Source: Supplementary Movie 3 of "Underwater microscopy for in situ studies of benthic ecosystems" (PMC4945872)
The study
The authors build a diver-deployed underwater microscope with a long working distance objective, an electrically tunable lens and a ring of focused LEDs, and use it to film living corals and other seafloor organisms in place.

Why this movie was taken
It is part of an observational study of coral-coral competition on the reef at Eilat, at 4-8 m depth. Two colonies attached to loose rock were moved to about 1 mm apart: Stylophora on the left, Pocillopora on the right. No stain or marker is mentioned; the image is reflected light in colour (the paper says white LEDs were used in most operations, but does not name the light for this movie). Single view, 5x objective, field 1.62 x 1.36 mm (about 1.9 µm per pixel at 860 pixels wide if uncropped). Filmed at night at 1 image per second, played at 120x, about 5.5 h in total, with no clock visible. The video was stabilised, contrast was stretched and small sensor smudges were removed.

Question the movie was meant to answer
What, if anything, do the two colonies do when placed close together, where, and when?

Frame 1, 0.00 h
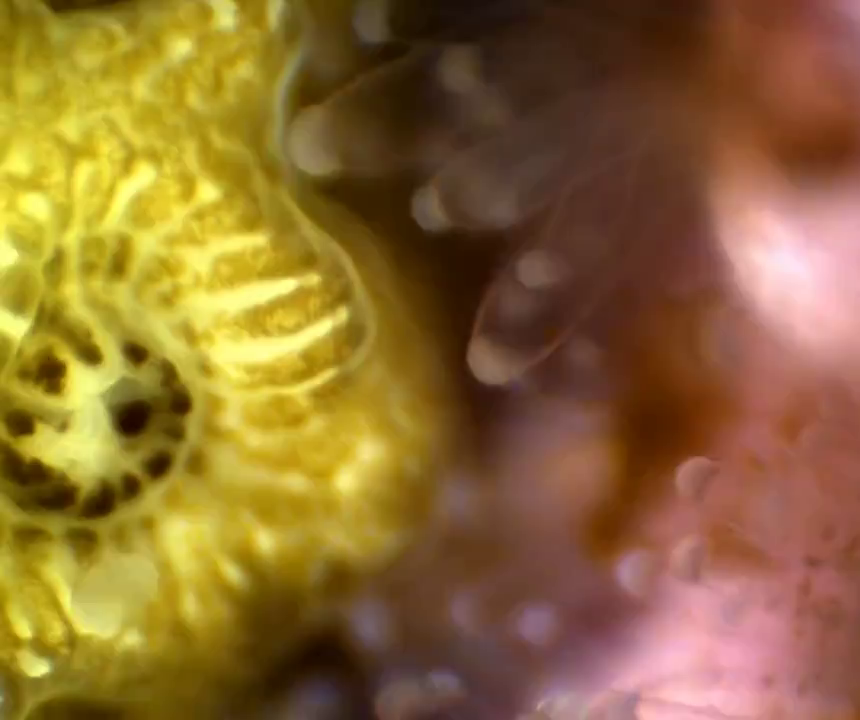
Two reef corals now face each other across a narrow strip of water. Each colony is a sheet of connected polyps over skeleton, fed by photosynthetic algae in its gastrodermis and by prey that its tentacles sting and pass to the mouth. The Stylophora tissue lies close over its skeleton around a polyp that looks contracted. Pale radial ridges, probably septa or mesenteries, surround a ring of dark pits, and no long tentacles are extended. Its yellow-brown tone fits dense algae, though illumination and contrast stretching also affect colour.

From the Pocillopora side, several translucent, hollow tentacles reach into the gap, as expected of a polyp feeding at night. Their pale tips and scattered knobs are probably clusters of stinging cells. The uppermost tip lies beside the Stylophora margin and another stops roughly 0.1 mm short in projection, but one view cannot establish contact because depth is unresolved.

The experiment asks whether this closeness provokes aggression. Other corals are known to extrude mesenterial filaments, the digestive cords of the gut, which sting and digest a neighbour's tissue outside the body. No such filament is identifiable here, and the facing Stylophora tissue looks continuous, so this frame serves as the baseline: Pocillopora expanded, Stylophora withdrawn, no visible damage.

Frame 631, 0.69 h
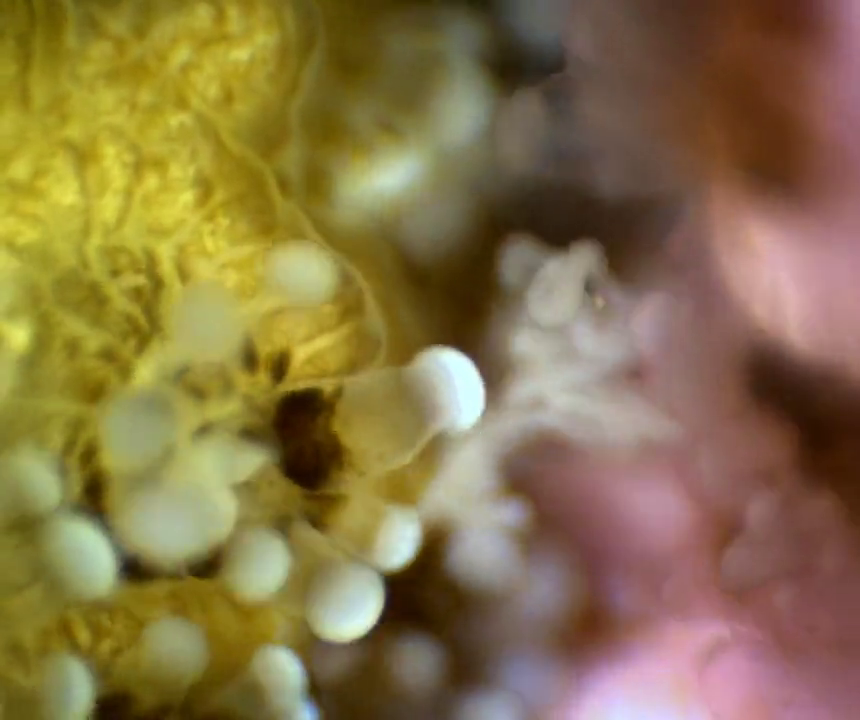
The encounter has escalated: Stylophora has expanded and probable mesenterial filaments now lie in the gap, while Pocillopora has drawn back. Stylophora's tentacles began to unfold by 0.02 h and formed a full crown by 0.04 h, so the baseline ring of dark pits was probably their retracted, alga-rich bases. Corals expand by relaxing muscle and filling hollow tentacles with water. The column moved too: between 0.38 and 0.46 h, and again near 0.65 h, it leaned and lengthened, carrying the leading tentacle tips about 0.3 mm toward Pocillopora before settling back.

Pale strands appeared beside the Stylophora margin near 0.35 h and reached the Pocillopora side in projection by about 0.43 h. Between 0.41 and 0.51 h Pocillopora's long tentacles, and most of the brown tissue behind them, left view. This fits a polyp contracting when stung, although focus also changed. By 0.53 h the strands had gathered into a coiled knot against the Stylophora margin, which favours Stylophora as their source, and by 0.65 h they had spread into smooth, branched-looking cords. That form favours gut filaments over mucus. Some Pocillopora tentacles returned around 0.63 h. Digestion is not demonstrated.

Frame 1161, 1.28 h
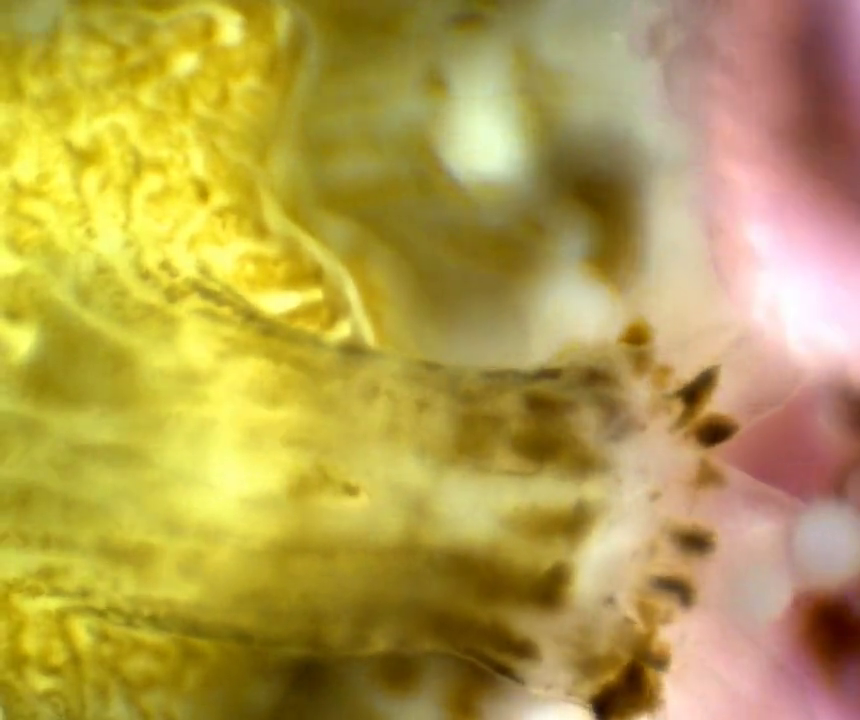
The Stylophora polyp has turned its whole body toward Pocillopora: its column now bridges most of the gap, carrying the oral end about half a millimetre past the colony margin. This is its second long reach. The column first stretched across at 1.04 to 1.08 h, by a little under 0.3 mm, shortened by 1.10 h, stayed low until about 1.15 h, then extended farther than before. Polyps extend by relaxing longitudinal muscle and squeezing trapped water with circular muscle, and the thinned wall and lengthwise bands, probably mesenteries, fit this. The dark tentacle-base patches now ring the advancing rim, with faint, thin-walled tentacles beyond it. A deeper Stylophora polyp had extended similarly by 0.99 h, so the response is not confined to one polyp; a shared chemical cue or colony nerve net could recruit both.

Between 0.79 and 0.99 h the pale strands fanned from the Stylophora margin toward Pocillopora, favouring Stylophora as their source, then became a bright, diffuse mass that was still exposed near 1.15 h, before the column covered it. Pocillopora's tentacles looked short and stubby when visible near 0.84 h, and it shows no clear counterattack. Contact seems likely, but depth is unresolved and tissue damage is not demonstrated.

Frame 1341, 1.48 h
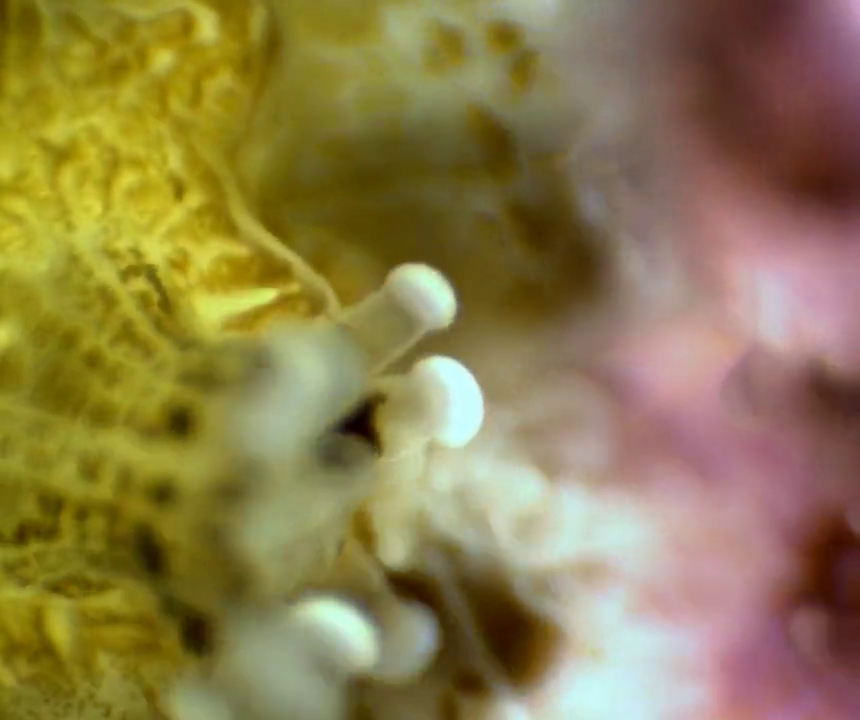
The Stylophora polyp has ended its reach and pulled back, leaving pale strands in the gap between its oral end and Pocillopora. The column stayed extended, with its rim flexing, until about 1.38 h. The oral end then turned as tentacles folded over it by 1.41 h, and the column shortened by roughly half a millimetre by 1.48 h. Longitudinal retractor muscles in the mesenteries probably drove this while water left the gut cavity. The wall, now puckered into rows of dark patches, and the short tentacles with dense, knobbed tips fit this contraction.

The looped strands became visible from about 1.44 h, as the polyp withdrew. A similar bright mass already lay in this part of the gap before the column reached over it, so the recoil may simply have uncovered filaments deployed earlier; fresh release, mucus or Pocillopora's own filaments remain possible. The deeper Stylophora polyp still extends, so this is not a colony-wide retreat. Pocillopora's tissue is too blurred to judge damage, and what triggered the contraction is not visible.

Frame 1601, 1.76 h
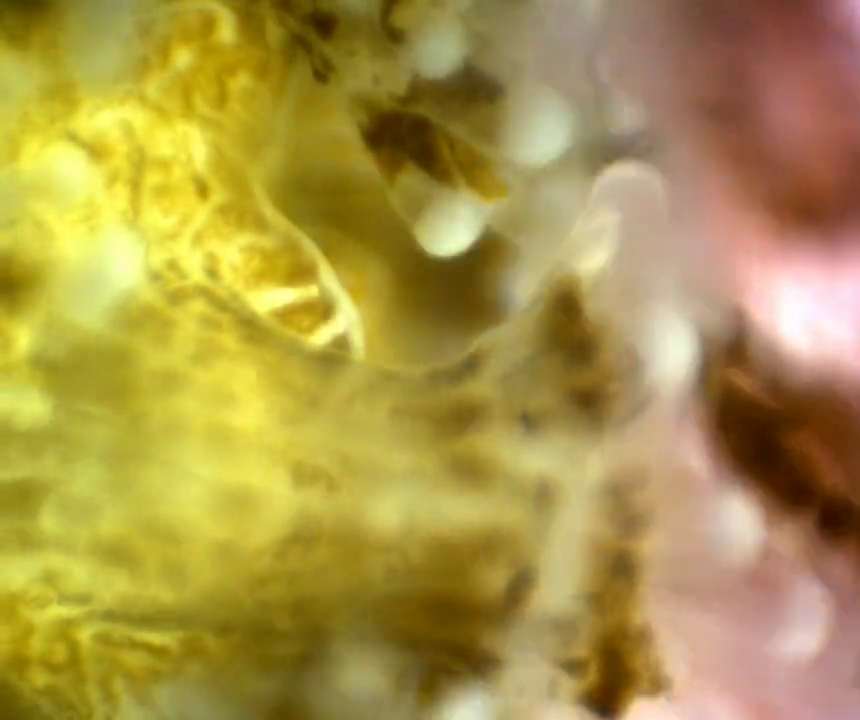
The Stylophora polyp has reached across again, so the 1.48 h withdrawal was a pause in a cycle of advance and recoil, not the end of its reach. By 1.52 h its column had re-extended by about half a millimetre. That takes under three minutes, so it fits hydraulic movement: longitudinal muscles relax while circular muscles press water along the gut cavity. Growth could not act so quickly.

A weaker recoil followed. By 1.62 to 1.67 h tentacles had folded back and the rim had drawn partway in, then by 1.72 h the polyp faced Pocillopora again. Pale strands reappeared in the gap at 1.62 h, again as the oral end lifted, which supports repeated filament deployment, though the column may simply have hidden them. They are not clearly visible now.

Faint, pale-tipped tentacles now span much of the remaining gap, probably bringing stinging cells close to Pocillopora. Other Stylophora tentacles have expanded nearby. Contact and tissue damage remain unproven, and probing or feeding could also produce this cycling.

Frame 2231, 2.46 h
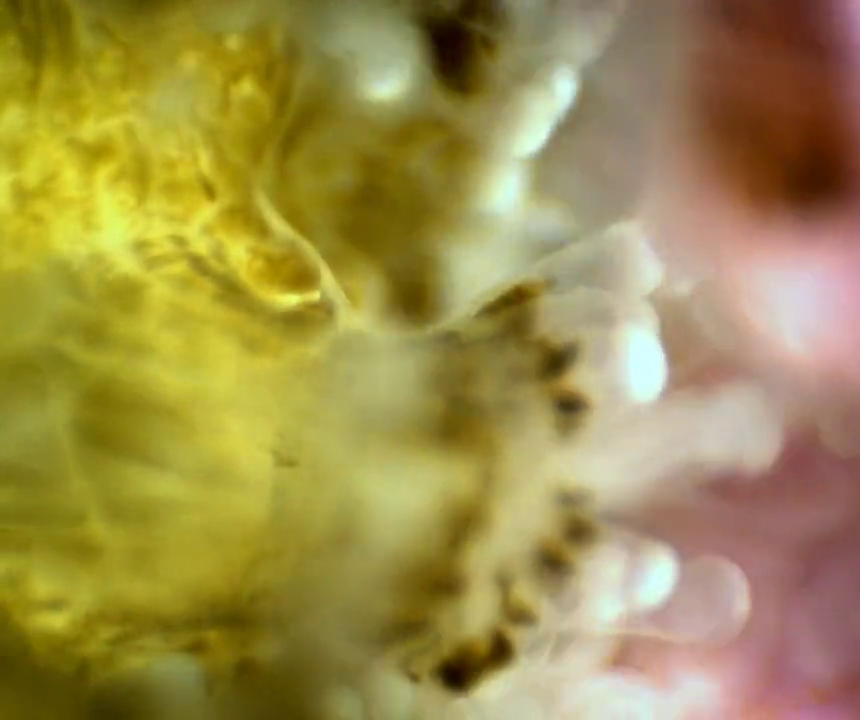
The Stylophora polyp has completed two more cycles of reach and recoil, the second deeper. It drew back about 0.4 mm by 1.81 h, reached far across again by 1.86 h, had shortened by 1.99 h, and by 2.05 h had drawn down onto its colony with its tentacles bunched as short, pale knobs around the oral end. It stayed down until about 2.2 h, a longer pause than the earlier recoils, but had re-extended by 2.34 h. The column is now broad, and tentacles a few tenths of a millimetre long overlap Pocillopora in projection.

Each recoil exposed pale, looped cords in the gap: briefly at 1.81 h, then from 2.04 to 2.22 h as a large tangle of smooth, hairpin-bent cord with strands spread toward Pocillopora. Most lack the swollen tip and brown base of a Stylophora tentacle, so mesenterial filaments are the best reading. In another stony coral these filaments carry stinging and mucus cells and express digestive enzymes (PMC11269664). A coiled mass still lay beside the column at 2.38 h but is not clear now.

A brown patch of Pocillopora facing the rim faded by 1.99 h, was visible again with short tentacles while Stylophora was down, then faded as it re-extended. A local polyp probably contracted and expanded, though focus and cover also changed.

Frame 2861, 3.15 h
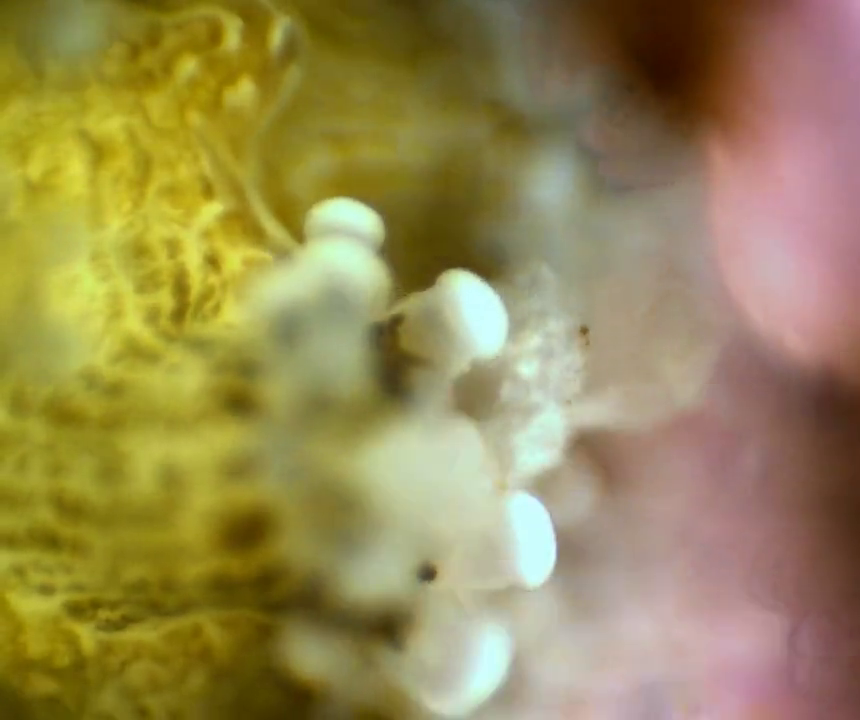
The Stylophora polyp has recoiled twice more and is only partly back out, while extruded cords in the gap persist and change form. It drew partway in by 2.54 h and stretched again by 2.61 h. It then shortened by about half a millimetre in little more than a minute and stayed down, its tentacles ringed around the upturned mouth region by 2.81 h.

Fine strands fanned from its rim toward Pocillopora by 2.57 h. The second recoil then revealed a spray of smooth, curled cords extending from among its tentacles toward Pocillopora. This is the best evidence yet that the main polyp deploys mesenterial filaments, probably through its mouth, although exit through the body wall or from a deeper polyp cannot be excluded. From about 2.76 h some ran straight to the Pocillopora side, as if under tension. At 2.92 h a tightly convoluted mass lay beside a smooth, lobed body that could be swollen tissue, mucus or filament out of focus.

The polyp leaned out again by about 3.0 h, but its tentacles stay short and swollen-tipped, reaching roughly 0.4 mm less far than at 2.46 h. The granular clump now before it, with dark specks, is probably mucus holding debris or spent filament. Digestion of Pocillopora remains unproven.

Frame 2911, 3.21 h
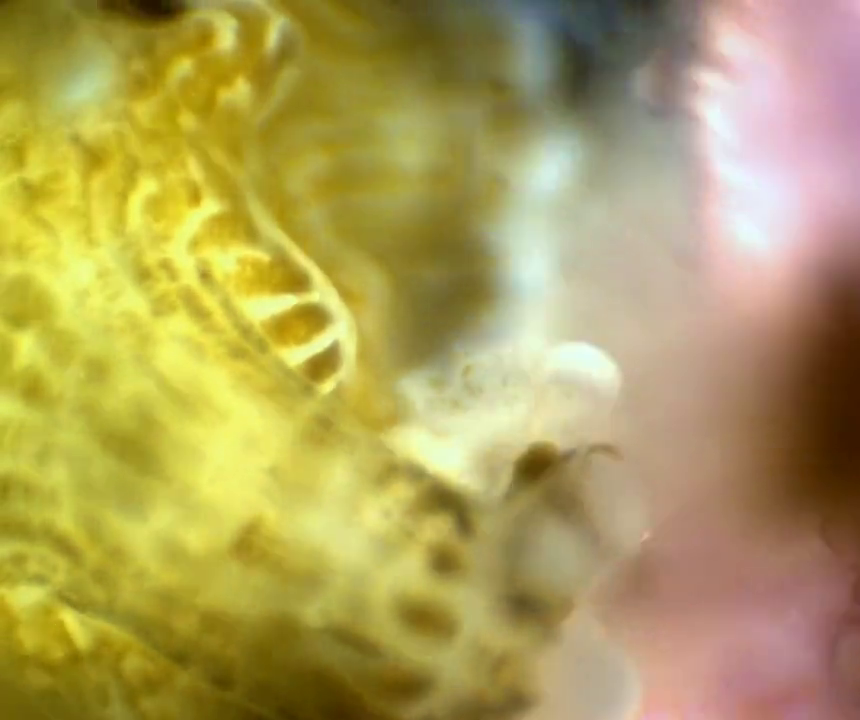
The Stylophora polyp has resumed its reach, so the partial recovery at 3.15 h was the start of another advance. Most of the movement came between 3.16 and 3.18 h, about a minute. The dark tentacle-base patches moved a few tenths of a millimetre toward Pocillopora, while the tentacle tips gained less. The column therefore did most of the extending, again consistent with water pressure acting on relaxed longitudinal muscle.

As the tentacles swung clear, they exposed pale crossbars separating brown pockets at the Stylophora margin. These bars then stayed still while the polyp moved, so they are probably septa or mesenteries at the base or in a neighbouring polyp, under thin, alga-bearing tissue. That margin appears intact.

Granular material now lies behind a pale tentacle tip. It may be the earlier clump carried along by sticky mucus, but it could be different material. No distinct filament cords are clear. Pocillopora's visible edge also changed, but with focus shifting, contraction or injury cannot be inferred.

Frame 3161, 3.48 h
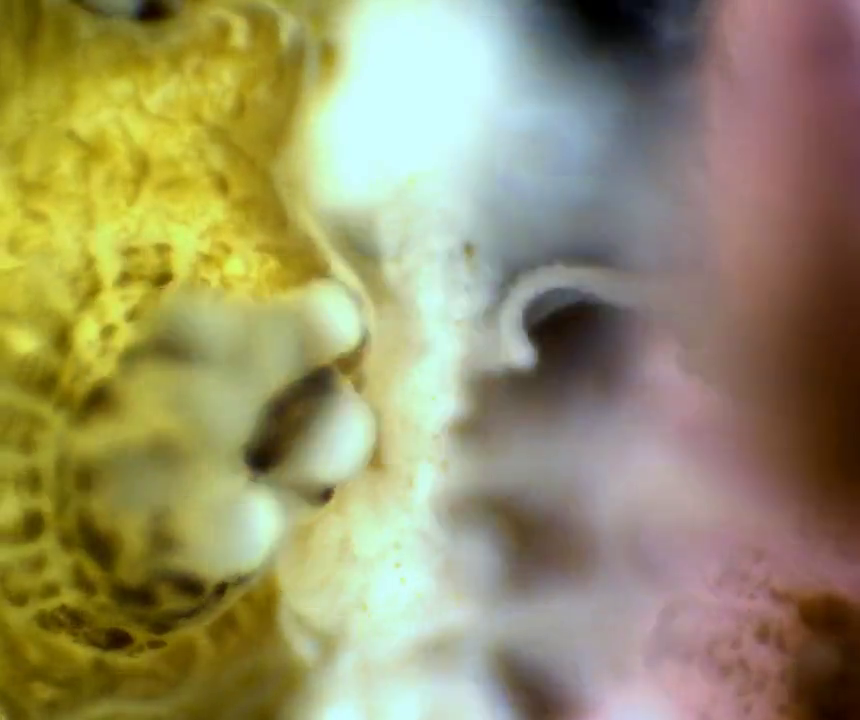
The Stylophora polyp has completed its reach and recoiled twice, leaving a large body of extruded material between the colonies. Its column kept stretching until about 3.35 h, when its rim overlapped Pocillopora in projection. It had pulled back by 3.39 h, leaned out again by 3.44 h, and now sits on its colony with short, swollen tentacles around the oral end. A second Stylophora polyp's tentacles entered the gap at 3.39 to 3.44 h, so several polyps are still engaged.

The granular clump stayed behind as the rim advanced, then spread into a broad band along the Stylophora margin. Similar brown specks recur in it, suggesting persistent, cohesive material, probably mucus mixed with filaments. Pale strands now bridge to Pocillopora. A smooth, hooked cord about 40 µm thick is the clearest candidate for a single mesenterial filament. Its far end fades toward Pocillopora, so it could be Stylophora's filament attached there or Pocillopora's own reply. Brown granules scattered on Pocillopora may be algae-bearing tissue, but digestion remains unproven.

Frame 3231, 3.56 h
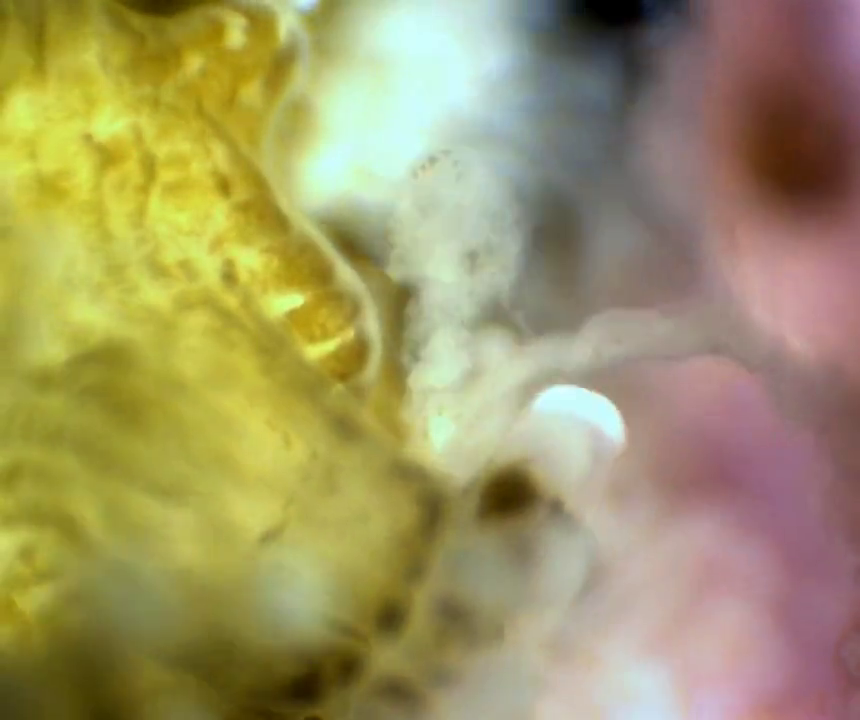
The Stylophora polyp has reached out again, within minutes of its last recoil, and the extruded material now forms a continuous-looking bridge to Pocillopora. Most of the advance came early: its leading tentacle tip moved about 0.4 mm by 3.52 h, then mainly flexed and turned while the column stretched smooth. This again fits water-driven extension.

Before the rim covered it, the lower part of the broad band resolved at 3.50 h into several smooth, looped cords. At least part of it is therefore probably mesenterial filaments, not just mucus. The hooked cord gave way to thinner strands by 3.51 h. By 3.56 h a thicker band joined the granular mass to the Pocillopora side, perhaps bundled filaments held together by mucus. It could carry digestive enzymes across, but which colony made it remains unresolved.

Between 3.53 and 3.55 h, Pocillopora's large brown area and scattered granules disappeared from view. Stylophora's margin stayed sharp, so Pocillopora tissue may have contracted or shifted, but local defocus or cover by the rim could also explain it. Tissue loss is not shown.

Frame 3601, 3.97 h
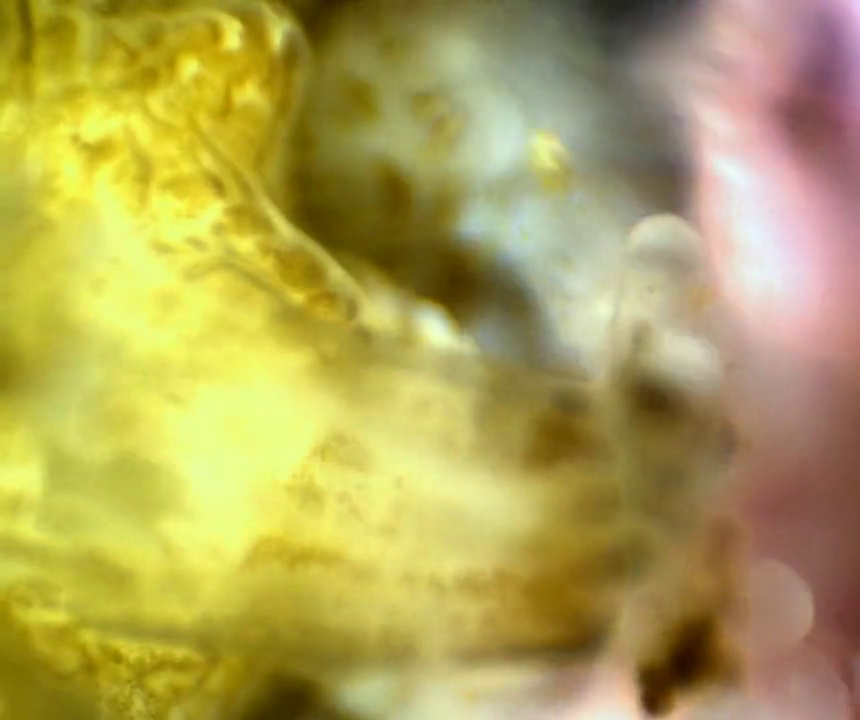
The Stylophora polyp has made its strongest push of this interval, recoiled partway and begun extending again. Between 3.70 and 3.83 h its rim advanced roughly half a millimetre, to overlap Pocillopora in projection. By 3.90 h it had given back much of that, its wall creased just behind the rim as expected if retractor muscles shorten a water-filled column, and by 3.97 h it was smooth and reaching again. At full stretch the dark tentacle-base patches resolved into pointed brown wedges around the oral end, probably pigmented or alga-rich tissue.

The material bridge was gone by 3.63 h and most of the granular mass by 3.70 h, so it was not a lasting attachment; retrieval, shedding and cover by tentacles all remain possible. A brown speck stayed nearly in place beside fine strands at 3.83 to 3.90 h, probably held by residual mucus.

Broad brown areas were visible on Pocillopora again from 3.63 to 3.76 h, weakening tissue loss as the explanation for their earlier disappearance. They then faded again, so contraction, movement or focus fits better.

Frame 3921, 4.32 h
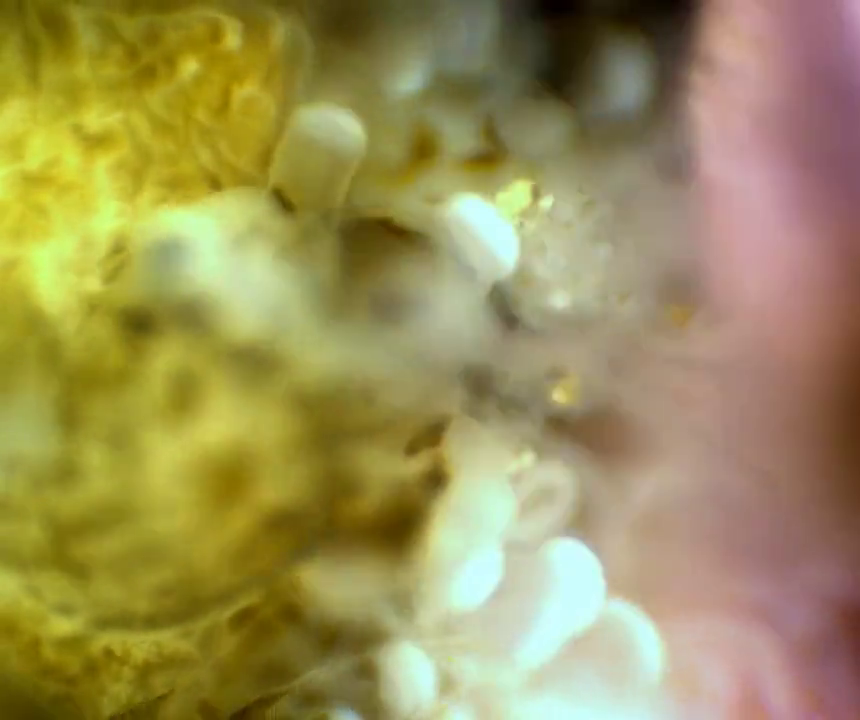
The Stylophora polyp has run two more reach-and-recoil cycles, so it is still active after hours of engagement. Its column was stretched at 4.03 h, shortened by 4.06 h, re-extended by 4.14 h and stayed out until about 4.31 h. By 4.32 h it had pulled back a few tenths of a millimetre within about a minute, with a squat, dark-patched wall and short, thick tentacles that are dense at the tip, as expected when retractor muscles contract and water leaves the gut cavity.

The first recoil briefly exposed a large mass of looped, ribbon-like cord at the Stylophora margin, spreading toward Pocillopora at 4.06 to 4.07 h. It is probably mesenterial filament, and the tentacles covered it again within about a minute. Granular material with yellow specks then lay beside the rim and against the column, joined by a folded loop near 4.17 h, and some remains between the tentacles. It is probably a cohesive mix of mucus and filament. A pale loop now beside the tentacles could be a filament or a tentacle seen end-on.

On the Pocillopora side, a large, rounded brown area became prominent by 4.03 h, varied, then largely left the view by 4.32 h. This is probably a polyp expanding and contracting, though focus also shifts. Injury remains unproven; Stylophora's margin stayed intact until its own polyp covered it.

